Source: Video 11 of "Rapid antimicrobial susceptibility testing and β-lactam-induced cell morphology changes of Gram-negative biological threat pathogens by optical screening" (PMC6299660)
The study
The authors incubate three Gram-negative pathogens (Yersinia pestis, Burkholderia pseudomallei, B. mallei) in broth with or without antibiotics, image the wells over time with an oCelloScope optical screening instrument, and compare the susceptibility calls with conventional broth microdilution.

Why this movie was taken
It belongs to a concentration series of the wild-type human isolate B. pseudomallei ATCC 23343 in the β-lactam combination amoxicillin-clavulanic acid (AMC). This well holds 32/16 µg/ml, the highest dose tested; the susceptibility breakpoint is 8/4 and this strain's conventional MIC is 2/1 µg/ml. Right: unstained, label-free grey image of cells in broth at 35 °C. Left: the instrument's plot for the well (E4, SESA normalized), a value calculated from total bacterial surface area detected by contrast against the background. Plot axis is elapsed time (hh:mm), running from 00:00 to a little over 12 h; 74 frames, so roughly 10 min apart. No scale bar.

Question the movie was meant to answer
How do the number, size and shape of the cells, and the instrument's growth value, behave over time at this drug concentration?

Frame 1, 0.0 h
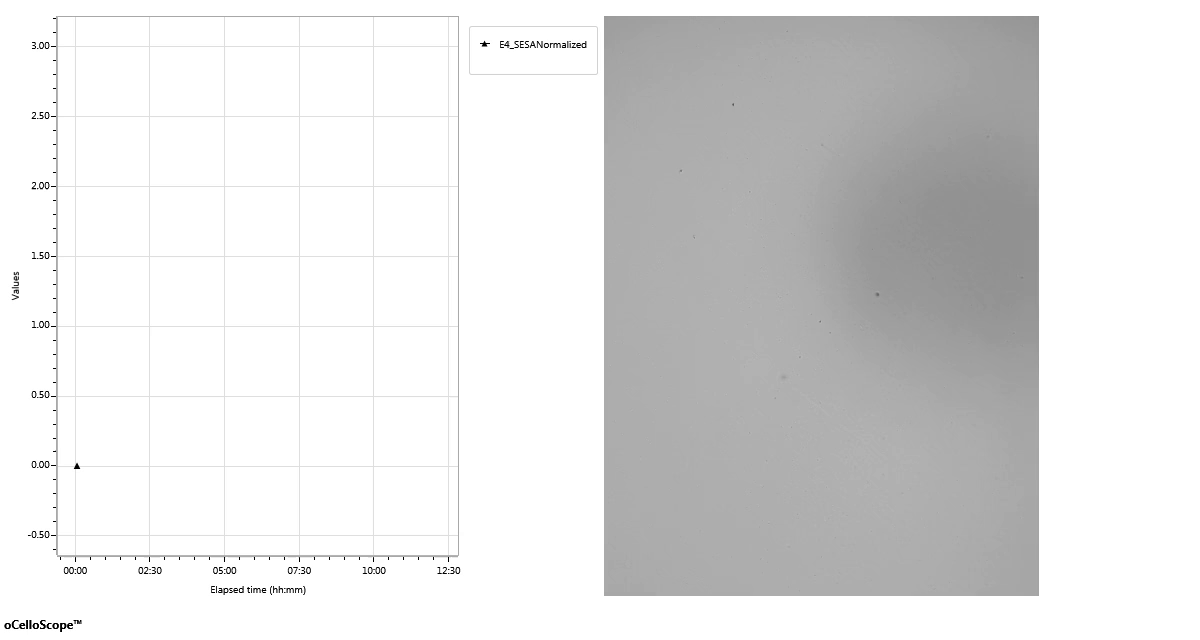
The system is a broth culture of *Burkholderia pseudomallei*, a Gram-negative rod that grows by inserting new peptidoglycan into its side wall and then building a septum to divide. Penicillin-binding proteins (PBPs) cross-link that wall, which holds the cell against its own turgor. Amoxicillin acylates the PBPs and blocks cross-linking. The species is known to carry a chromosomal class A β-lactamase, PenA, that can destroy amoxicillin (PMC6045580), and clavulanate is there to inactivate it.

At 32/16 µg/ml the cells face 16 times this strain's MIC, so the experiment asks whether they still gain any biomass before the drug stops or kills them. From other work on Gram-negative rods, blocking the division PBP gives filaments, while blocking several PBPs gives bulging, wall-deficient cells and lysis. Filaments or swollen cells would add surface area without any increase in cell number, so the growth value and cell shape need to be read together.

At the start, hardly any of the inoculum is visible: only a few isolated dark specks stand out, too small to show rod shape or to separate cells from debris. Most cells are probably suspended out of focus or too faint to detect, so the few specks do not give the inoculum size. The broad shadow is uneven background, not growth. The single SESA point, at 0.00, is probably the normalized baseline rather than evidence of no cells, and no drug response can be read yet.

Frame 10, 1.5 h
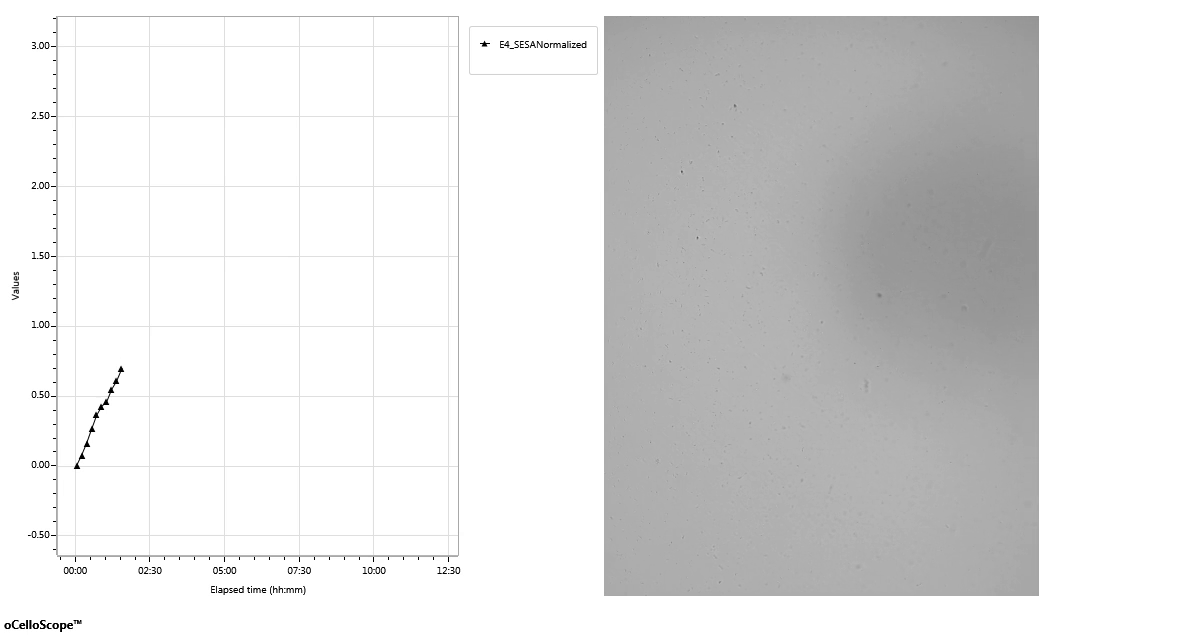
The well's detectable bacterial surface area rises from the first readings, so 32/16 µg/ml of drug has not produced an immediate net loss of visible cell material. SESA climbs from 0.00 to about 0.70 in 1.5 h, with a brief slowing near 0.7 to 1.0 h. In the sharpest part of the field, detectable bodies rise from about 7 to about 70, nearly all at new, dispersed positions.

The drug has not yet set this well apart. The companion drug-free well reaches 0.66 at the same time, also without a lag, with about 90 bodies in the same area. Visible numbers also rise faster here than one division an hour could supply. Most of the rise is therefore probably cells from the inoculum settling into the focal plane or becoming dark enough to detect.

The rest may be real enlargement: when β-lactams inhibit the division PBP in other Gram-negative rods, cells keep adding mass and side wall without completing septa. The specks are still too small to show filaments or bulges, so early growth under drug and settling cannot yet be separated, and this rise alone does not indicate resistance.

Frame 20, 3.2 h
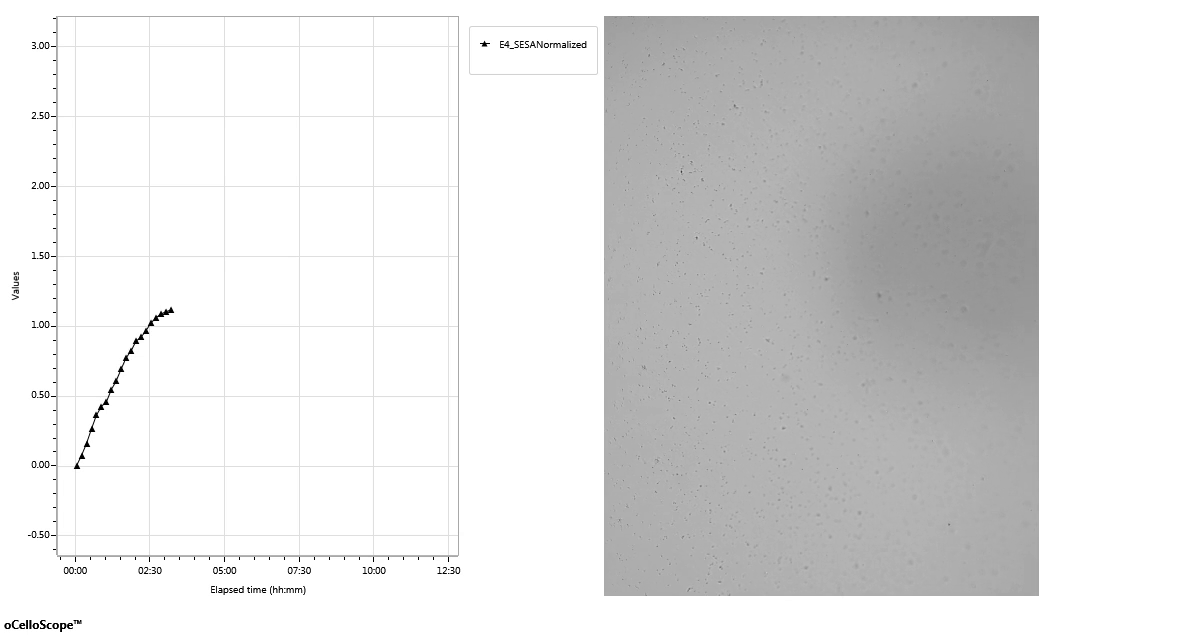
The population is still gaining detectable surface, but the gain is running down, and the drug's effect now shows. SESA rises from about 0.70 to 1.12, its slope easing after about 2 h and falling to roughly a quarter of its earlier rate by 2.8 to 3.2 h. The companion drug-free well matches this curve to about 2.2 h, then pulls ahead to 1.36.

Most of the gain is more bodies rather than larger ones. Detectable bodies in the sharpest part of the field rise about sevenfold, to roughly 500, much as they do without drug, while their typical detected size hardly changes. This fits continued settling and cells darkening enough to be detected. The few bodies that can be followed from 1.5 h gain about half again in contrast, whereas drug-free bodies grow about fivefold in place and build clusters. Enlargement is therefore real but small.

The cells are mostly compact dots, single or in small groups. In the companion 16/8 µg/ml well cells are plainly thread-like at this time, so filaments would have been resolved here. Compact bodies fit broader PBP inhibition, with the weakened wall yielding to turgor; in *B. pseudomallei*, higher amoxicillin-clavulanate doses are known to give more spheroplasts (PMC7364477). Their wall state is still a guess. No widespread loss of cells is visible, so the slowing suggests arrest rather than mass lysis.

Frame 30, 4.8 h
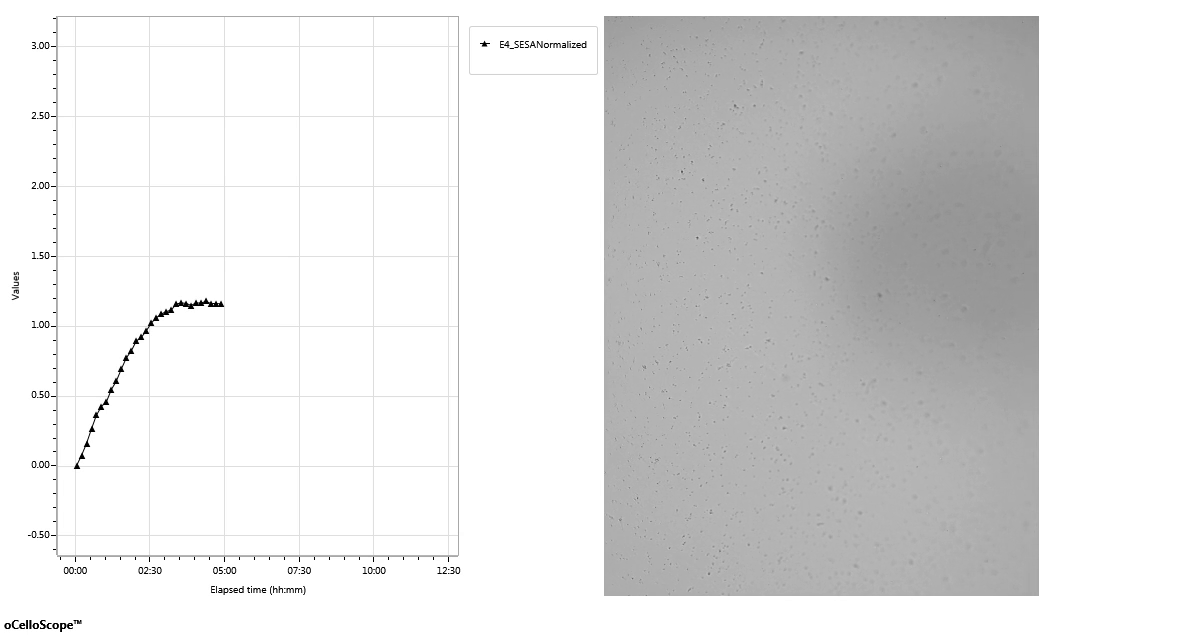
The population has stopped gaining detectable surface: SESA makes a last small step from about 1.12 to 1.16 by 3.5 h, then stays at 1.14 to 1.18 through 4.8 h. The cells are still sparse and scattered, so this is unlikely to be stationary phase from exhausted nutrients. Drug-imposed arrest fits better, with clavulanate probably keeping PenA from clearing the amoxicillin. The end of settling could also flatten the curve, but drug-free cells in the companion well keep adding surface, reaching 2.00 at 4.8 h as their clusters spread.

Most bodies keep their positions over half an hour or more, as expected of cells resting on the well floor rather than swimming. None founds a microcolony, and almost none is a filament. One small group trails a single thin thread from about 4.2 h, perhaps one elongated cell. At 16/8 µg/ml in a companion well, cells first form filaments, which then give way to dark round bodies like those here. The higher dose therefore appears largely to bypass the filament stage.

A flat value does not show that the cells are alive. Slow lysis balanced by enlargement, or dead cells whose envelopes still give contrast, would look the same. What the plateau does argue against is net growth or rapid, widespread disintegration.

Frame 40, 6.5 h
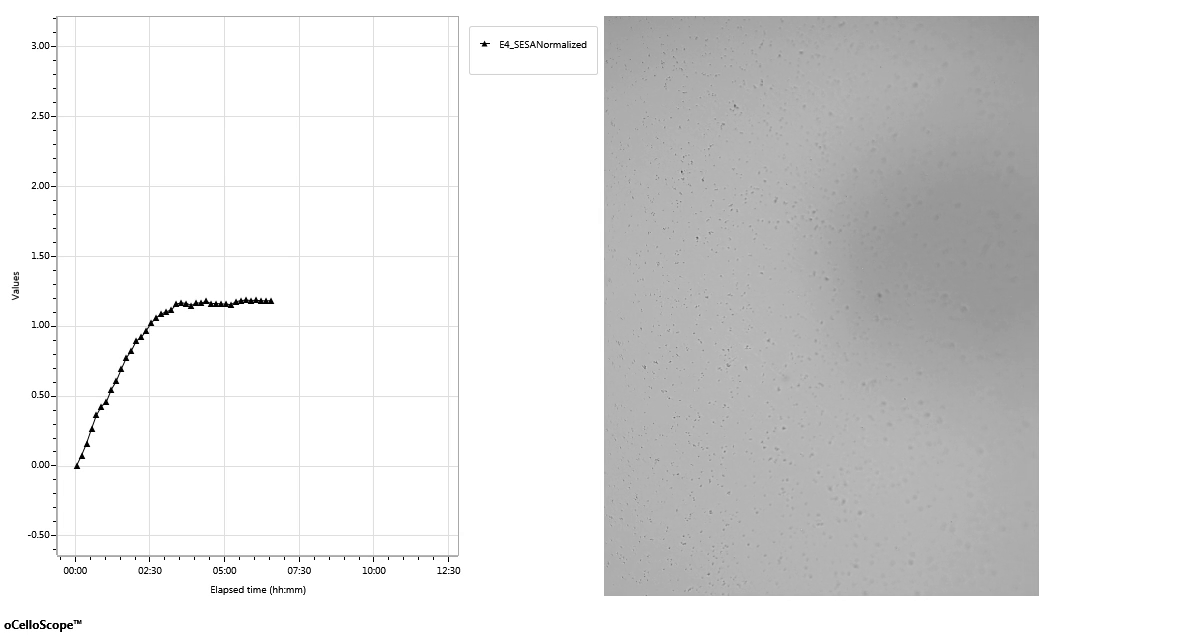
The population remains arrested: SESA stays between about 1.15 and 1.19 through 6.5 h, and the slight step near 5.3 h is no larger than the plateau's earlier scatter. The flat phase now spans about three hours. Untreated *B. pseudomallei* in rich broth typically doubles in about an hour or less, so even a small fraction of cells growing normally should have begun to lift the curve.

This strengthens the case that amoxicillin is still holding the PBPs blocked. Clavulanate is known to lose activity gradually in warm broth, which could let surviving cells' PenA destroy the amoxicillin, but no regrowth suggests that has happened yet.

Several of the larger bodies persist where they were, without obvious filaments or clusters forming around them. Their persistence argues against wholesale disintegration, though intact arrested cells and dead cells with lasting envelopes still cannot be told apart.

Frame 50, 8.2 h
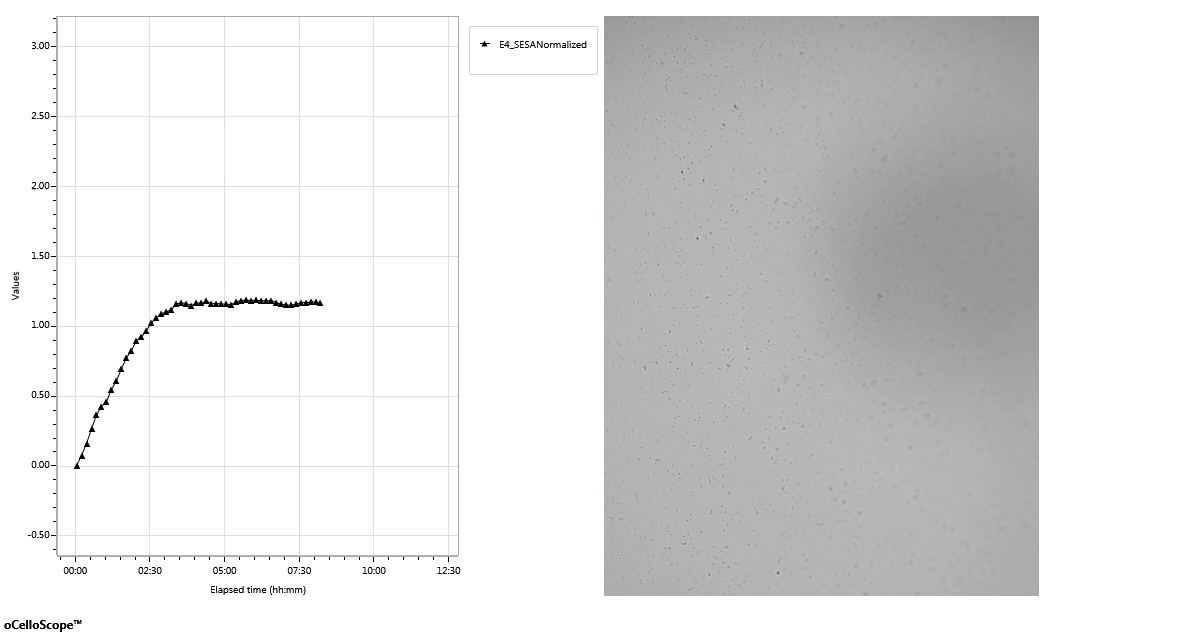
The population stays arrested, with no net gain or lasting loss of detectable surface. SESA sags from about 1.18 to 1.15 near 7 h and is back to about 1.17 by 8.2 h, within the plateau's usual scatter. That dip is unlikely to mark a wave of lysis, because the number of detectable bodies is the same at 6.5 and 8.2 h. About nine bodies in ten keep their places; the remaining tenth drop from view and a similar number appear, as slow drifting into and out of focus would give. No microcolony forms, and the single thread seen earlier remains the only clear one.

The plateau has now lasted nearly five hours, long enough for cells doubling hourly to increase more than twentyfold. If more than a few percent had escaped PBP inhibition, their descendants should probably be visible by now. This qualifies the earlier claim about "even a small fraction": rarer survivors could still go unnoticed. Amoxicillin probably remains effective, or has already killed most cells; without regrowth in drug-free broth or a viability stain, the movie cannot say which.

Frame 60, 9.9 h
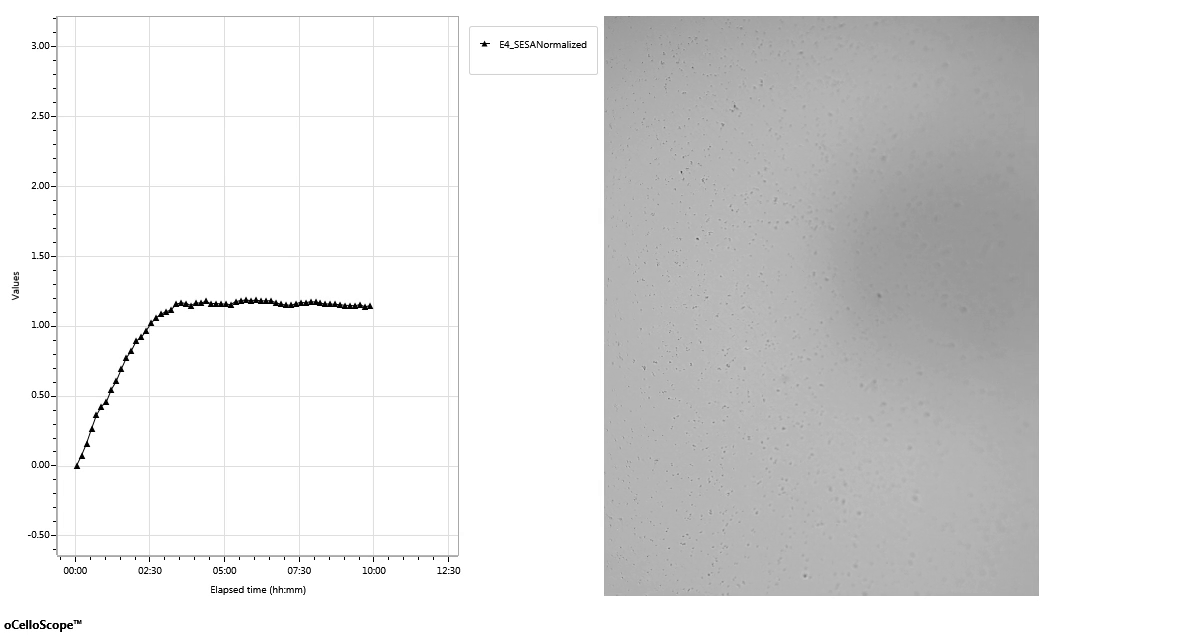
The population is still arrested, with no sign of regrowth after almost ten hours in drug. SESA eases from about 1.17 to 1.14 to 1.15 by 9.0 h and stays there through 9.9 h, at or just below the bottom of the plateau's earlier range. Most bodies remain scattered in place, with no microcolonies or new filaments.

If this small sag is real, a few cells may be lysing, or dead cells may be leaking cytoplasm and losing contrast. About a tenth of the bodies drop from view between 8.2 and 9.9 h and slightly fewer appear, so detectable bodies fall by roughly 6%. None is caught bursting, and a change this small is hard to separate from measurement drift. Wholesale lysis is still not what the movie shows.

The continued lack of recovery suggests that any clavulanate decay has not yet let PenA rescue a detectable fraction of cells. At 16 times the MIC, amoxicillin could also lose much of its activity and still inhibit them, or the cells may already be too damaged to resume growth.

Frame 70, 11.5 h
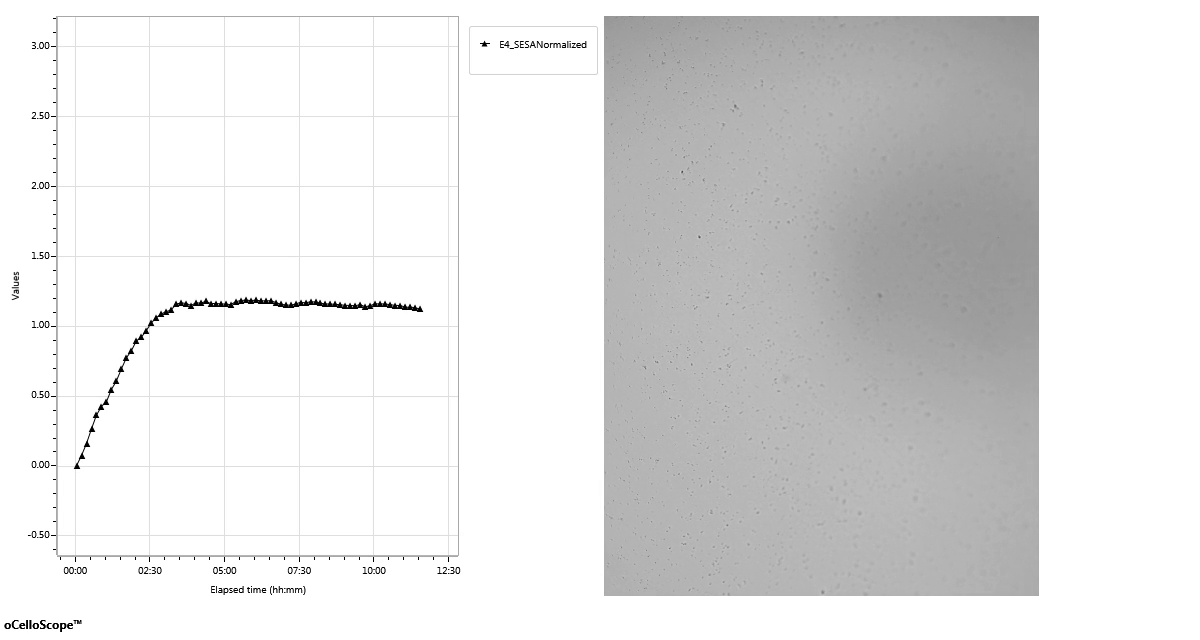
The population still shows no regrowth, and a slight loss of detectable cell material has begun. SESA recovers from about 1.14 to 1.16 by 10.2 to 10.4 h, then steps down almost steadily to about 1.12 by 11.5 h, its lowest value since the plateau formed. The rebound weakens the idea that the sag at 9.9 h marked cell loss, since lysed cells would not regain surface.

The newer decline is more consistent in direction but still small. Detectable bodies fall by roughly a tenth between 9.9 and 11.5 h, and those that persist fade slightly, strong and weak alike, without microcolonies or new filaments. A few dark specks present since the start of the movie hold their contrast over the same hours, so focus or illumination drift is a less likely cause. Probably some cells whose walls can no longer be repaired are leaking cytoplasm and fading toward the background. No individual burst is resolved.

With β-lactams, slow loss after prolonged arrest is plausible, because autolysins can keep cutting peptidoglycan that blocked PBPs cannot rebuild. PenA-driven recovery would instead push the curve upward, and none is seen.

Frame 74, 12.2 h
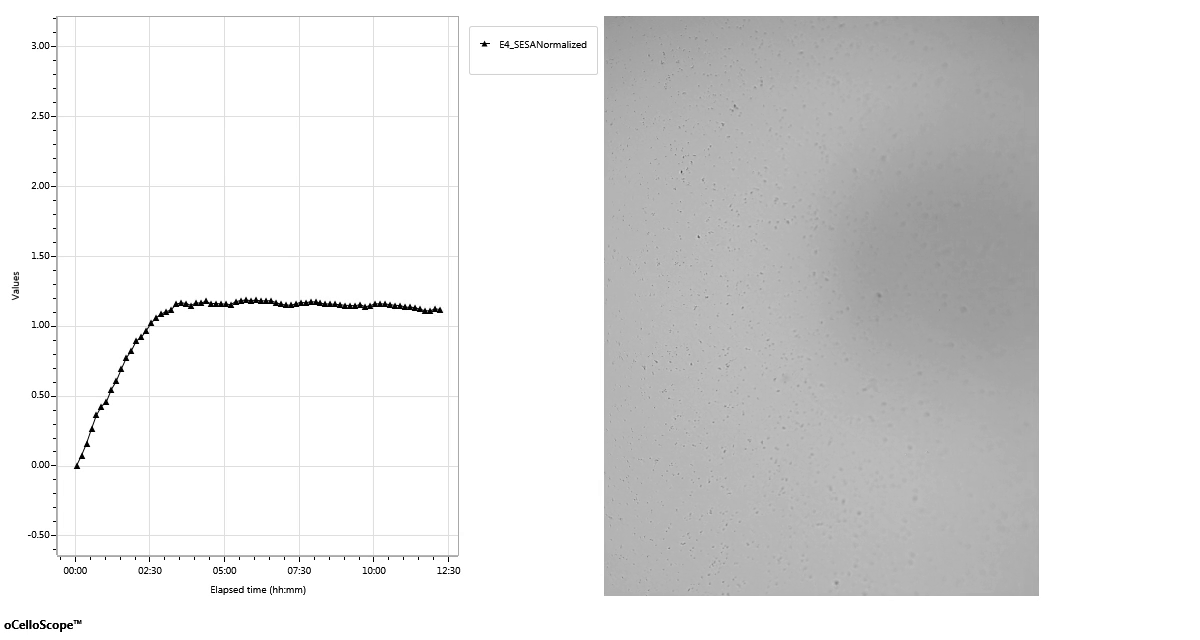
The population ends the movie still arrested, and the slight loss of detectable surface does not develop into progressive lysis. SESA slips from about 1.12 to 1.11 by 11.9 h, then levels at 1.11 to 1.12 through 12.2 h. The number of detectable bodies levels too, about 18% below its value at 8.2 h. Most of the remaining bodies stay in place, with no microcolony, clear lengthening or burst. The late loss therefore looks real but limited: some cells have probably leaked or lysed, while most keep enough envelope and contents to be seen.

Over twelve hours, then, the cells gained surface for about three hours, then stopped for about nine. The early gain was probably mostly cells settling or becoming detectable, plus some enlargement before PBP blockade halted growth. Amoxicillin-clavulanate has held this strain without detectable PenA-driven escape, consistent with its susceptible MIC of 2/1. Inhibition is clear, but killing is not: arrested cells and dead cells with lasting envelopes look alike here, and only regrowth in drug-free broth would separate them.

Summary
*Burkholderia pseudomallei* grows by cross-linking new peptidoglycan with its penicillin-binding proteins (PBPs). Amoxicillin blocks those enzymes, while clavulanate protects it from the species' β-lactamase, PenA. At 16 times the MIC, a field with only a few visible specks at 0 h became one of many small, compact bodies by 3.2 h. SESA rose from 0.00 to about 1.12, steeply at first and then slowing. It matched the companion drug-free well until about 2.2 h, then fell behind. Most of this rise was probably cells settling into focus or becoming detectable, because bodies appeared at similar rates in both wells. Enlargement of individual bodies was small, where drug-free ones grew about fivefold between 1.5 and 3.2 h.

From about 3.5 h the population held at 1.14 to 1.19, with no microcolonies and only a rare thread. It was too sparse for nutrient exhaustion to be likely, so PBP blockade is the best explanation. From about 10.4 h SESA eased to 1.11 to 1.12, ending at 12.2 h with most bodies still in place. Detectable bodies fell about 18% between 8.2 and 12.2 h while specks present since the start kept their contrast, so this is probably slight cell loss or leakage. The cells stopped gaining surface, but the movie does not show whether the rest died.

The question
The movie and its companion wells answer most of this. The growth value rises until about 3.5 h, stays nearly flat and dips slightly at the end (plots at 3.2, 6.5, 9.9 and 12.2 h). It peaks near 1.19, against about 1.94 at 8/4 µg/ml, 1.72 at 16/8 and 2.12 without drug. Sustained growth is therefore absent at this dose, consistent with a susceptible strain. Visible number in the sharpest part of the field rises from about 7 to 500 between 0 and 3.2 h, holds near 550, then slips to about 470; settling prevents reading the early increase as division. The cells stay small and compact. Filaments are plainly resolved at 8/4, and at 16/8 before dark round bodies take over, so their near absence here is real. Fine size and wall state remain unresolved.

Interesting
1. Detectable surface rises without a lag and slows smoothly over 3.5 h. This could be settling, or residual growth before PBP blockade takes full effect. I favour a large settling share, with moderate confidence, because bodies appear at similar rates with and without drug. Killed cells in an identical well would give the settling curve; z-stacks and timed colony counts would show any growth.

2. Cells appear to shift with dose from long filaments at 8/4, through filaments then round bodies at 16/8, to compact bodies almost from the start at 32/16. In other *B. pseudomallei* strains, rising amoxicillin-clavulanate gives more spheroplasts and faster lysis, perhaps through PBP-2 and PBP-1 (PMC7364477). Confidence in spheroplasts here is moderate; intact arrested cells or dead envelopes remain possible. High-magnification imaging with a membrane dye and propidium iodide would show shape and permeability, labelled penicillin binding would show which PBPs are occupied, and washout into drug-free broth would test viability.

3. No regrowth appears during nearly nine hours of plateau, although clavulanate is known to decay in warm broth. Either enough inhibition remains or the cells are beyond recovery. I am confident there is no large-scale regrowth, but not about the reason. Measuring both drugs over time, comparing a *penA* deletion strain and plating for survivors would separate these.

